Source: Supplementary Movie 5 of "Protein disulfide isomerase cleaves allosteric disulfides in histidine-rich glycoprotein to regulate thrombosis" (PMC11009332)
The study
The authors use a laser to injure the wall of small arteries (arterioles) in the cremaster muscle of living male mice, film the clot by intravital microscopy, and test what HRG, and an enzyme that may act on it (protein disulfide isomerase), do in clotting.

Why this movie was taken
It compares mice lacking one or both proteins. Four panels, left to right: WT (normal), Hrg-/- (no HRG), F12-/- (no FXII) and DKO (neither protein), all on a C57BL/6 background. Grey is the transmitted-light view of the vessel and surrounding tissue. Red is platelets (Dylight-649 anti-CD42c antibody); green is fibrin (Alexa-488 59D8 antibody). Each panel shows one injury site. Playback is 16 times the recorded speed; no clock is visible in the first and last frames. Scale bar 30 µm.

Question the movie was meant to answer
Do platelet accumulation and fibrin generation after laser injury differ between the four genotypes, in amount, timing or position?

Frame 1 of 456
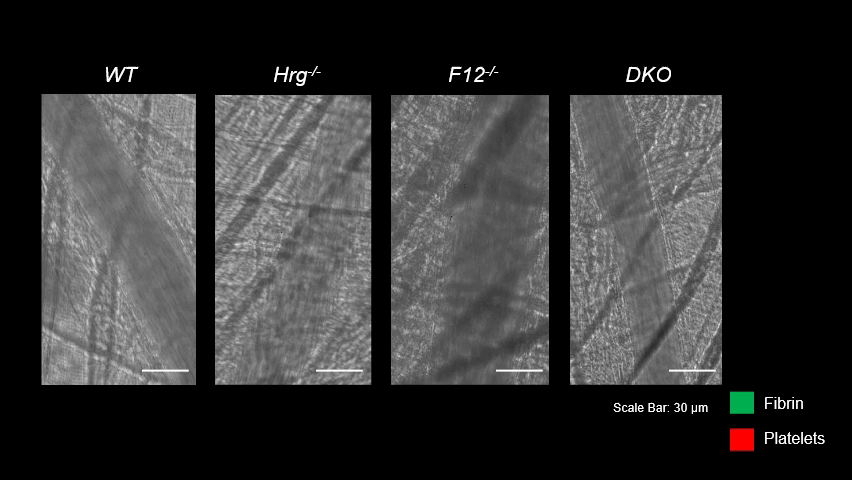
Each panel shows an arteriole crossing the cremaster muscle, with an endothelium-lined, smooth-muscle-wrapped wall around fast-flowing blood. Intact endothelium keeps platelets quiescent through nitric oxide and prostacyclin, and restrains thrombin through thrombomodulin and heparan sulfate-bound antithrombin. The laser will break that restraint. From other work in this model, injured endothelium and exposed tissue factor start thrombin generation, which activates platelets and converts fibrinogen to fibrin. FXII offers a second route: once activated on a negatively charged surface, it cleaves FXI and amplifies thrombin. HRG is known to bind activated FXII and dampen it, and it also binds heparan sulfate and fibrinogen. If HRG acts mainly by restraining FXII, losing HRG should enlarge the clot, and losing FXII as well should cancel that effect.

All four arterioles now appear to be at rest. Neither the CD42c platelet signal nor the fibrin signal is visible in any panel, and no lumen holds an obvious plug. Labelled platelets are probably circulating, but too fast and dispersed to register. Faint streaks along the lumens fit moving red cells, though one frame cannot prove flow. The vessels differ in width and focus, so local flow may differ between these single injuries as well as genotype.

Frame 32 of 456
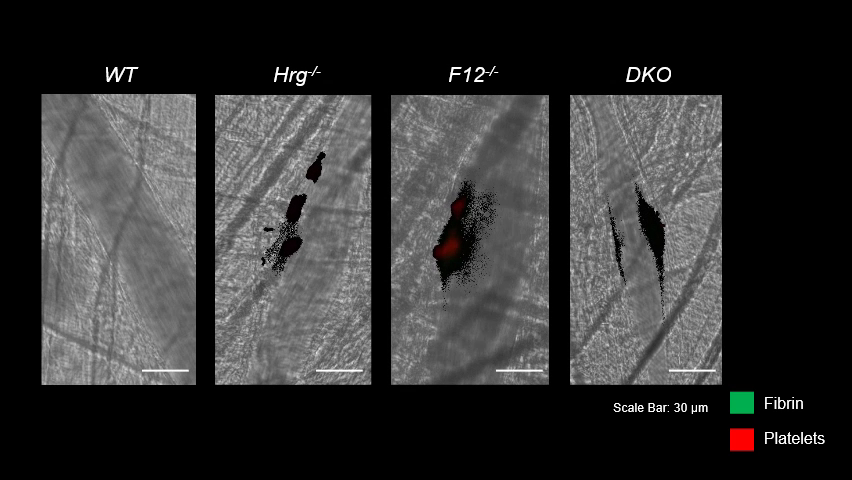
Injury has switched three of the arterioles from rest to early clot formation. The F12-/- vessel leads: platelets collect at one wall focus, then a second focus along the same wall, and the CD42c signal brightens. Platelets are probably tethering through GPIb to von Willebrand factor at the damaged wall, then recruiting others through ADP, thromboxane and thrombin. Their arrival without FXII shows that this step can begin without the contact pathway, as expected if tissue factor starts it.

The DKO arteriole responds differently: it constricts. Its lumen beside the injury narrows from about 30 to 16 µm as weak deposits appear along both walls. Injured endothelium has probably lost its nitric oxide brake, and activated platelets or the laser itself may drive the smooth muscle. The narrowing will alter local shear, whatever the genotype.

Hrg-/- develops a row of discrete foci along one wall, already faintly CD42c-positive. DKO's deposits sit just above the display threshold and cannot be assigned to platelets or fibrin. Fibrin is at most a faint trace in F12-/-.

WT shows no deposit yet. Injury times are not marked, so this could reflect a later laser pulse; genotype effects cannot be ranked.

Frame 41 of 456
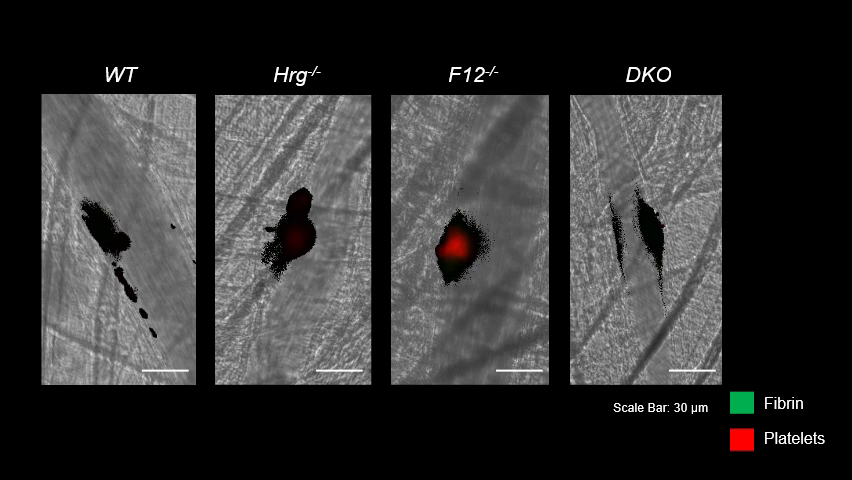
Injury has now triggered clotting in WT too: from a previously clear wall, a deposit builds, with a shifting chain of small patches beyond it along the same side. These are probably loosely tethered platelets or small aggregates moving along the wall, although the weak label cannot yet identify them. WT's earlier silence therefore reflected a later start, not failure to respond.

Elsewhere, growth competes with shear. In Hrg-/-, the two neighbouring platelet foci enlarge and merge, while the outlying one grows and then abruptly disappears, probably by embolizing. The F12-/- second focus also proved transient, vanishing early. Its main mass brightens in CD42c and draws into a compact core, as expected when activated platelets bridge through αIIbβ3 and fibrinogen and begin to contract. A very faint fibrin trace persists at its edge, so any early fibrin there did not need FXII.

The DKO arteriole reaches its tightest constriction, about 15 µm or half its resting width, and has only just begun to relax. Its wall deposits grow and then recede slightly without a platelet core; the few CD42c specks lie at the outer, tissue side of the larger deposit, so they may be platelets that leaked into the injured wall rather than recruits from the lumen.

Staggered starts still prevent ranking the genotypes.

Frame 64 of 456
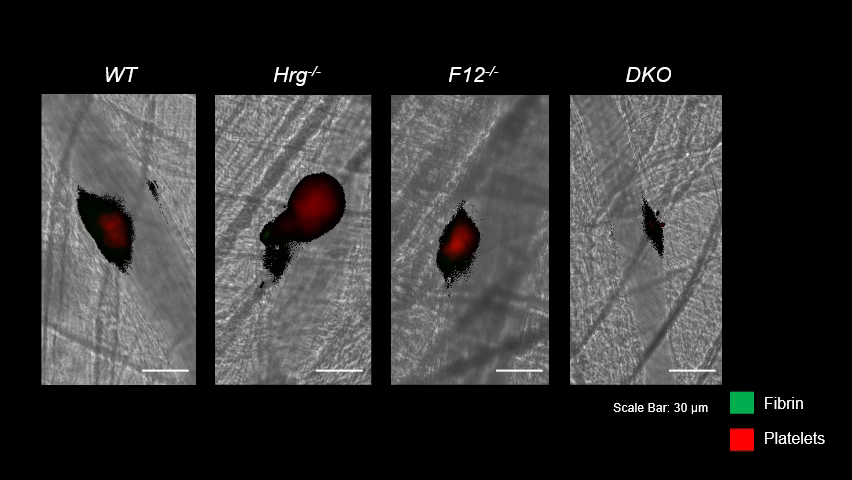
Platelet thrombi are now being remodelled by accretion and shedding. In WT, the patches along the wall join the main deposit and turn CD42c-positive, supporting their identity as platelets, then abruptly vanish, probably by embolizing. The anchored part survives and builds a platelet core.

The Hrg-/- thrombus grows most: its platelet foci fuse into a rounded head bulging into the lumen, tethered by a narrow neck, probably drawn out by flow. Fibrin appears as a small focus at the neck's wall end, with a fainter trace along WT's wall side. This fits thrombin being most concentrated near exposed tissue factor, while flow dilutes it further out.

In F12-/-, the platelet core peaks, then loses about half its CD42c signal. Contraction alone should concentrate label, so platelets are probably leaving too. The DKO arteriole relaxes partway, to about 24 µm, and as its walls part it loses nearly all of one wall deposit and much of the other; flow returning through the wider lumen may have washed out weakly held material.

The larger Hrg-/- mass fits HRG restraining clotting, but one injury per genotype cannot establish that, and only DKO visibly constricted.

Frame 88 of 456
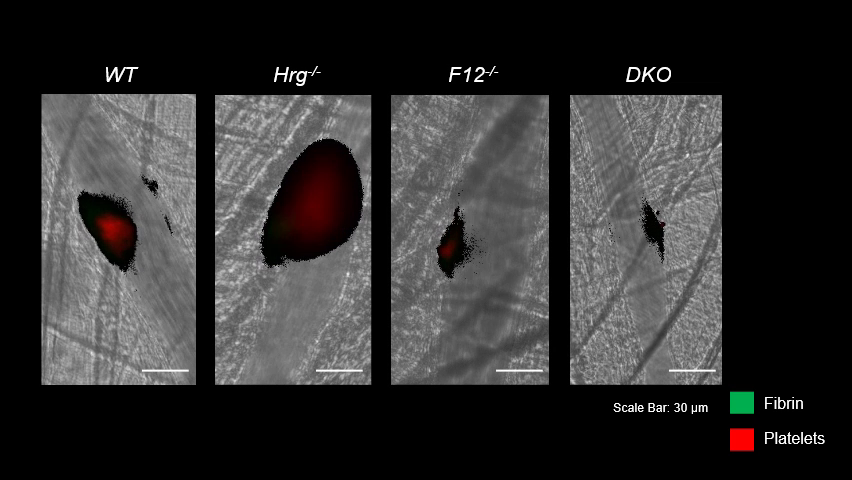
Flow is now testing how firmly each platelet thrombus holds together. The Hrg-/- head keeps recruiting platelets and stretches along the vessel, its tip tapering as shear pulls on it, while its wall end stays anchored. There the fibrin focus gradually strengthens, consistent with thrombin continuing to form near the injured wall and probably reinforcing that attachment. The abrupt final broadening comes with dimmer platelet and fibrin signals and altered tissue focus, so it cannot be read as pure growth.

In F12-/-, the platelet mass is drawn into a tail, the tail thins and disappears, and a smaller, dimmer remnant stays at the wall. This supports the earlier suspicion of platelet loss. DKO briefly gains a labelled platelet focus, then loses it, so its platelets can still adhere but are not retained.

WT's core brightens modestly over faint wall-side fibrin, suggesting accretion roughly keeps pace with loss. FXII may aid retention, but flow or injury differences could also explain this.

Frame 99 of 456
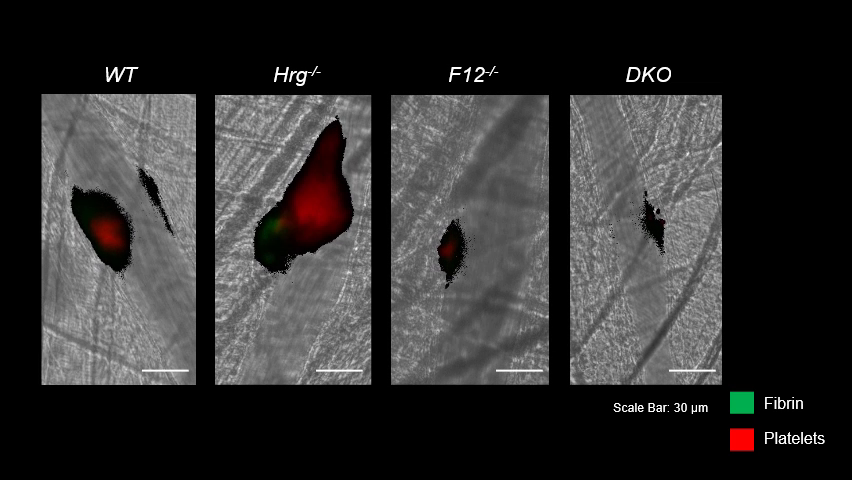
The Hrg-/- thrombus is organising into a fibrin-rich base and a platelet-rich body that flow keeps reshaping. Its earlier broadening was mostly defocus: the swelling peaks, then collapses back to the neck-and-head form as the tissue sharpens. Fibrin now occupies the wall end and meets platelets at the neck, so thrombin activity probably remains concentrated near the injury. The head then extends a narrow, dimmer tip along the vessel, consistent with shear stretching a loosely packed platelet shell, as described in other work, while the base stays anchored.

WT keeps a compact platelet core with faint fibrin on its wall side, and weakly labelled patches along the opposite wall lengthen and join into a strip, probably a small second deposit.

The F12-/- remnant holds its size, so its remaining platelets are stably attached despite little fibrin. DKO still retains almost no labelled platelets. Fibrin is thus clearest where HRG alone is missing, though these remain single injuries.

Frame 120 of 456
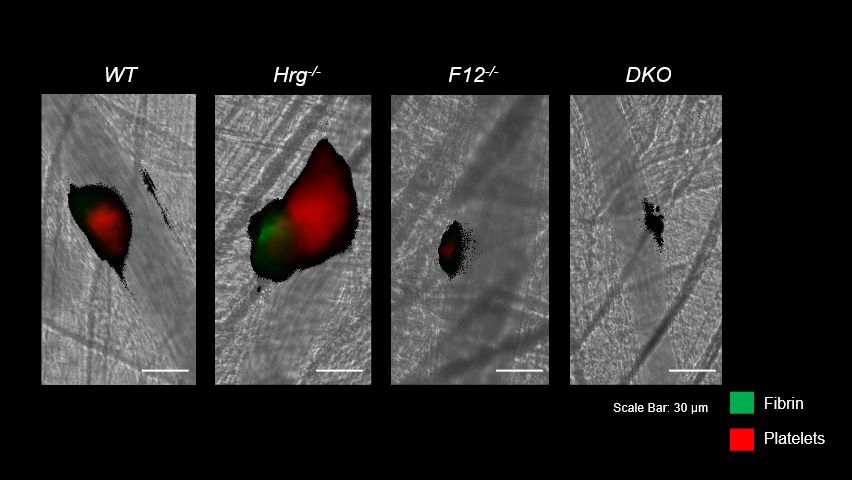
The Hrg-/- thrombus is now doing two things at once: fibrin accumulates steadily in its wall-anchored base, while the platelet head turns over at its tip. The fibrin signal more than triples within the base, partly as focus finishes recovering, but barely enters the head, so thrombin is probably still working mainly near the injured wall, where the packed clot shelters it from flow. The tip retracts, is drawn out again, sheds small fragments just beyond its end, then shortens. This fits shear peeling off loosely attached platelets, yet the head's body broadens, so recruitment outpaces this loss.

WT's platelet core blurs and dims, then sharpens again within a few frames; a focus change explains this better than loss and regrowth of platelets. Once sharp, the core is brighter than before the blur, so it has probably grown modestly, and its lumenal end draws into a short tail. Its opposite-wall strip thins and breaks up, so the second deposit did not consolidate.

The F12-/- remnant stays small but attached, while DKO loses its last labelled speck. Fibrin build-up without HRG, and its near absence without both proteins, fit FXII-driven amplification, but DKO also retains few platelets to support thrombin generation, and its arteriole is still partly constricted.

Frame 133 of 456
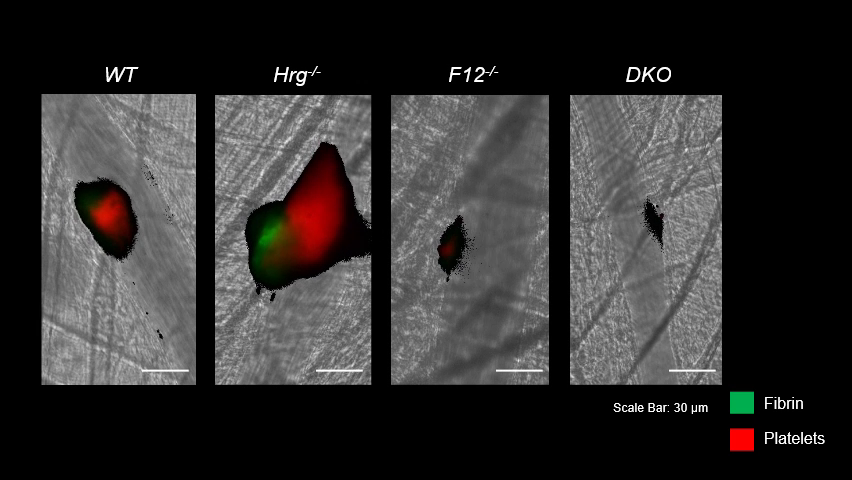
The Hrg-/- thrombus keeps strengthening at its base while flow reshapes its platelet shell. Fibrin brightens along the wall-anchored side and overlaps slightly further with platelets at the neck, consistent with continuing thrombin activity in the sheltered interior. The head's tip sheds small fragments and blunts, while a weakly labelled flank spreads further across the vessel, out of view. These are probably loosely packed platelets, newly recruited or displaced from the head, because the bright platelet region does not widen with them.

WT's thrombus sheds its lumenal tail, and a patch then appears beyond that end, followed by a smaller one farther along. This fits a platelet fragment embolizing downstream. The remaining core is more compact and slightly brighter, with wall-side fibrin now easier to see, so losing its periphery does not dislodge it. The opposite-wall strip has nearly gone.

F12-/- and DKO deposits fluctuate without net growth. DKO regains only a platelet speck, so its surface can still capture platelets but has not yet built a stable core.

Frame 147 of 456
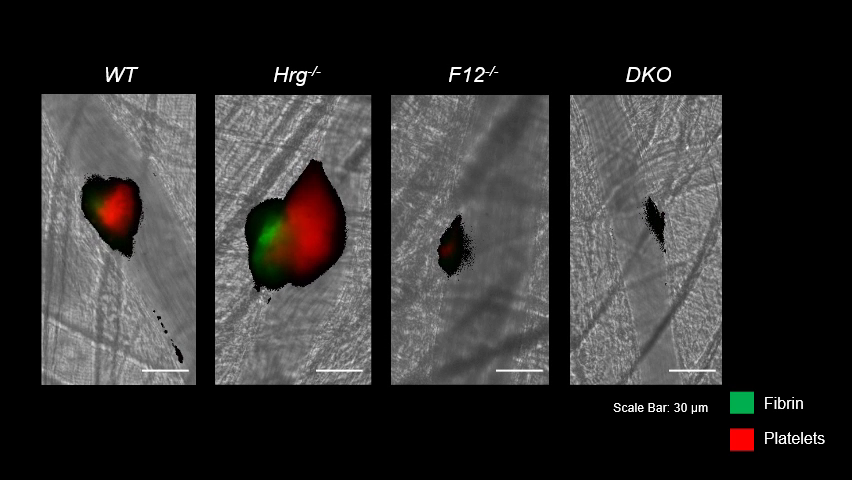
The Hrg-/- thrombus has swung from recruitment towards net platelet loss, but only in its outer shell. The weakly labelled flank disappears first, confirming that those platelets were loosely held. The head is then drawn into a long, dim tip that thins, breaks into small specks and is gone, leaving a shorter, rounder head. The stretching probably loads weak platelet-platelet bonds until they fail. The fibrin-rich base keeps its shape and brightness throughout, so the anchored part withstands forces that strip the periphery.

In WT, a platelet patch creeps along the wall away from the thrombus, trailing a string of smaller ones. Free in the blood it would vanish almost at once, so it is probably rolling or repeatedly re-tethering, perhaps through GPIb and von Willebrand factor. The WT core stays compact beside its faint wall-side fibrin.

F12-/- keeps its small, dim remnant. DKO loses its platelet speck again, so capture without retention continues.

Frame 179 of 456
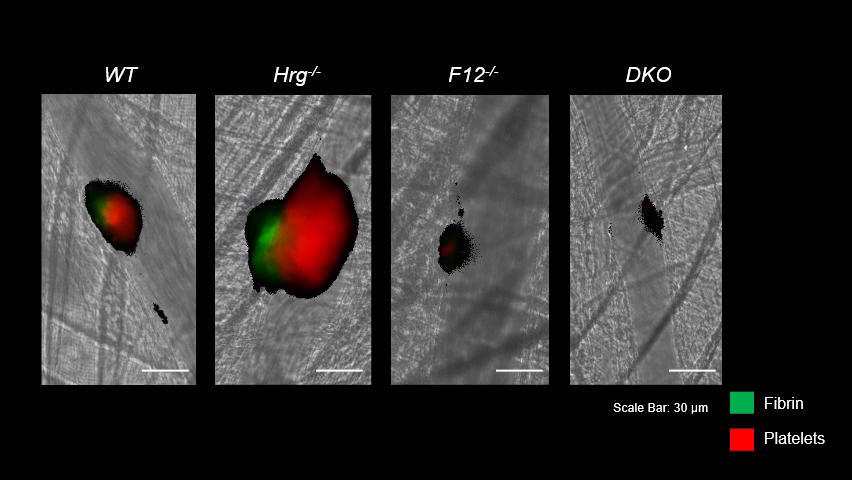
The Hrg-/- thrombus has returned to net growth, so the platelet loss noted last time was only a brief swing. The head broadens into the lumen and, unlike the earlier weak flank, the bright CD42c region widens with it, so platelets are probably being recruited and packed in rather than just displaced. The tip stays narrow and dim, still stretched by shear. Fibrin in the base hardly changes, so this growth phase adds platelets without matching fibrin, perhaps driven by ADP and thromboxane from activated neighbours.

WT moves the other way. Its thrombus loses peripheral platelets and its core shrinks and dims slightly, which favours shedding over contraction alone, while wall-side fibrin persists. Fresh patches repeatedly appear along the downstream wall, probably platelets shed from the clot and re-tethering.

The F12-/- remnant extends short strands from both ends, then loses them; a later tip, faintly CD42c-positive, gives way to a separate patch beyond it. Platelets still attach but are poorly retained. DKO shows only a very faint platelet trace.

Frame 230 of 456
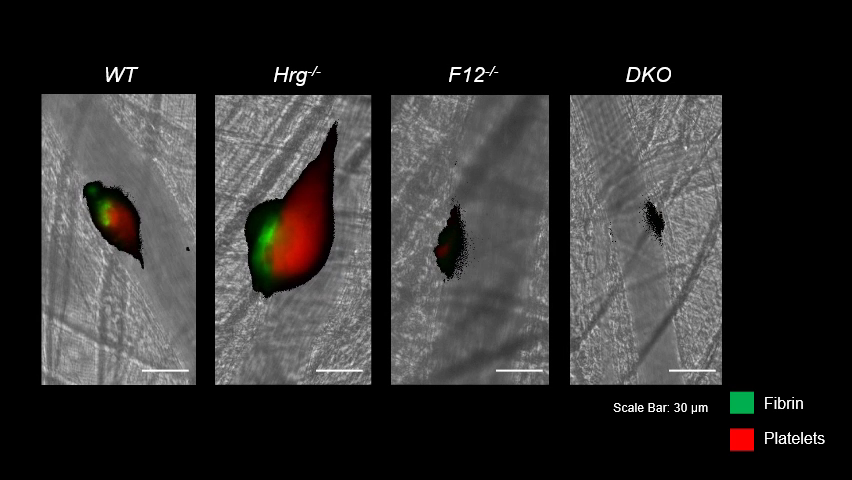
Platelets and fibrin are now following separate courses: platelets are being lost while fibrin holds or builds. In Hrg-/-, growth peaks early, then the platelet signal falls by about 40% from that peak. Some goes as whole pieces: a weakly labelled flank bulges from the head, and the next moment a CD42c-positive fragment lies beyond the tip and is gone. The head narrows, and its remaining outer platelets are quickly drawn into a long, faint tail. Shear is probably stripping and stretching weakly bonded platelets faster than recruitment replaces them. The fibrin-rich base keeps its shape and gains signal slightly, so it still anchors what remains.

WT repeats this at smaller scale. Its platelet core shrinks and draws out a short tail, while fibrin brightens in discrete spots, overlaps the core and appears in a small lobe at the opposite end. Thrombin is therefore probably still active, although contraction or a focus change could also sharpen the fibrin.

The F12-/- remnant gains a strand with weak CD42c signal that joins its end and parts from it repeatedly, while its fibrin stays very faint. DKO's deposit thins and loses detectable platelet signal even though its arteriole is back near resting width. Without FXII, these two sites still show little fibrin.

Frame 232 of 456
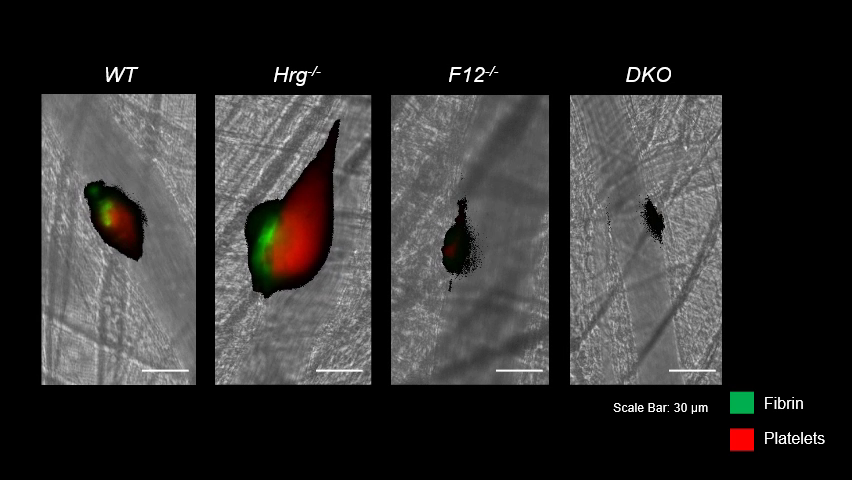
Over this brief interval, flow trims the platelet margins while the anchored, fibrin-bearing parts stay put. WT's short tail retracts or breaks off and the patch downstream of it vanishes, leaving a blunter end, but the wall-side fibrin and adjoining platelet core are unchanged. This fits loose platelets detaching from a better-bonded interior.

The Hrg-/- head keeps its long, dim tip. A speck appears just beyond the tip and is then gone, probably a small shed fragment, so stretching has cost it little over this step. Its fibrin-rich base does not visibly change.

In F12-/-, the strand thins sharply and then thickens again with faint CD42c signal. Its platelets may be being lost and replaced, but its weak label lies so close to the display threshold that slight movement or a focus shift could make it flicker. DKO's weak deposit shows no meaningful change and still no clear platelet or fibrin core.

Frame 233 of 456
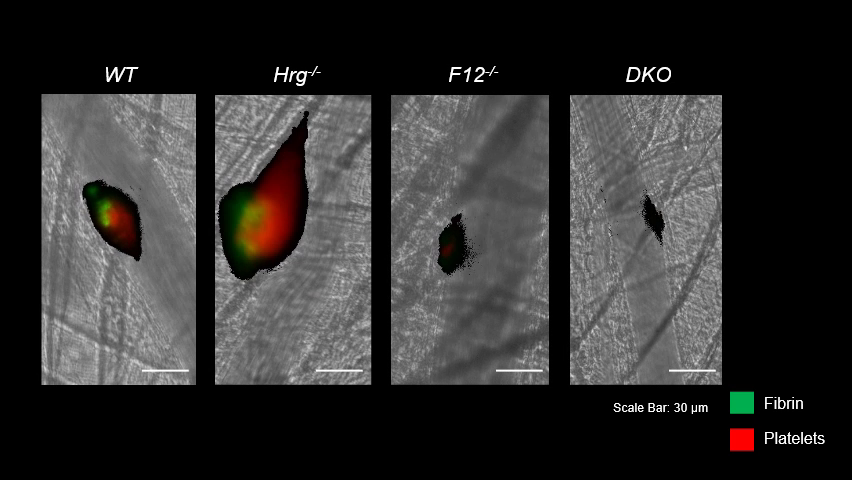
The clots themselves barely change over this single-frame step. Instead, the muscle around the Hrg-/- arteriole moves, probably through muscle twitch or breathing, and carries the thrombus with it. The jolt is uneven between images: the tissue appears about 7 µm from where it was, the fibrin about 16 µm and the platelets about 20 µm. A clot attached to its vessel cannot travel further than that vessel, so the tissue, fibrin and platelet images were probably exposed one after another while the muscle was moving. The smeared fibrin band and its new overlap with the CD42c signal then come from this mismatch, not from fibrin spreading into the platelet mass, which could hardly polymerise so abruptly. The head keeps its tapered form, so the movement has not pulled it apart. A tiny bead at the tip may be a platelet clump about to detach.

The F12-/- remnant shows less of its thin strand and of the short one opposite, leaving its weakly CD42c-positive body. With label this close to the display threshold, one frame cannot tell detachment from flicker. WT keeps its fibrin-bearing core, and DKO still shows no clear platelet or fibrin core.

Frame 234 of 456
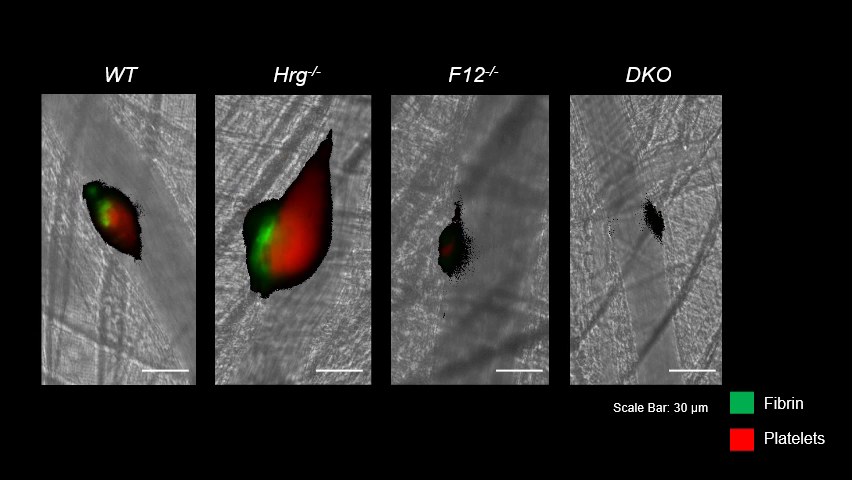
The Hrg-/- arteriole and its thrombus return almost to where they were as the surrounding muscle settles, and the clot shows the same organisation: a fibrin base at the wall and a platelet head drawn out by flow. Fibrin is at once a bright, narrow band beside the CD42c-rich mass again. Polymer could not spread into the head and withdraw that fast, so the overlap one frame earlier was a passing product of tissue movement. The base and head survive the jolt unchanged, so their attachment tolerates at least this much motion. The bead at the tip is no longer visible; it may have been shed, or the movement alone may have shaped it.

The F12-/- strand reappears, as expected if weak label is crossing the display threshold, although brief re-tethering fits equally well. WT and DKO do not meaningfully change.

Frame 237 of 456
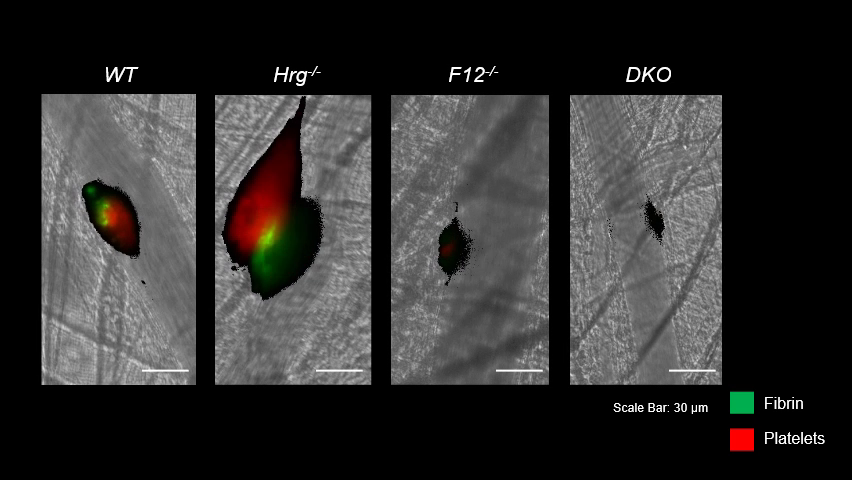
The Hrg-/- thrombus keeps its organisation until the last step, when its platelet head appears to jump about 27 µm, past the fibrin and toward the injured wall. The clot almost certainly did not rearrange this way: the head moves as one piece and keeps its teardrop shape, the fibrin stays within a micrometre of its former place, and the move would carry platelets through the wall. The surrounding tissue meanwhile appears displaced by only about 8–9 µm. The muscle probably twitched again between separate exposures of fibrin, tissue and platelets, as in the smaller jolt a few frames before.

The mismatch is informative, because it lifts the platelet image off the fibrin image. A dim fibrin signal covers much of the head's former footprint, fading away from the wall. It cannot be spill-over from the CD42c label, which is now elsewhere. Sparse fibrin may thus extend into the platelet mass, although out-of-focus light from the bright band or nonspecific antibody could contribute.

The F12-/- strand briefly thickens with faint CD42c, then thins and breaks, consistent with unstable tethering. A tiny patch appears downstream of WT's unchanged core. DKO does not meaningfully change.

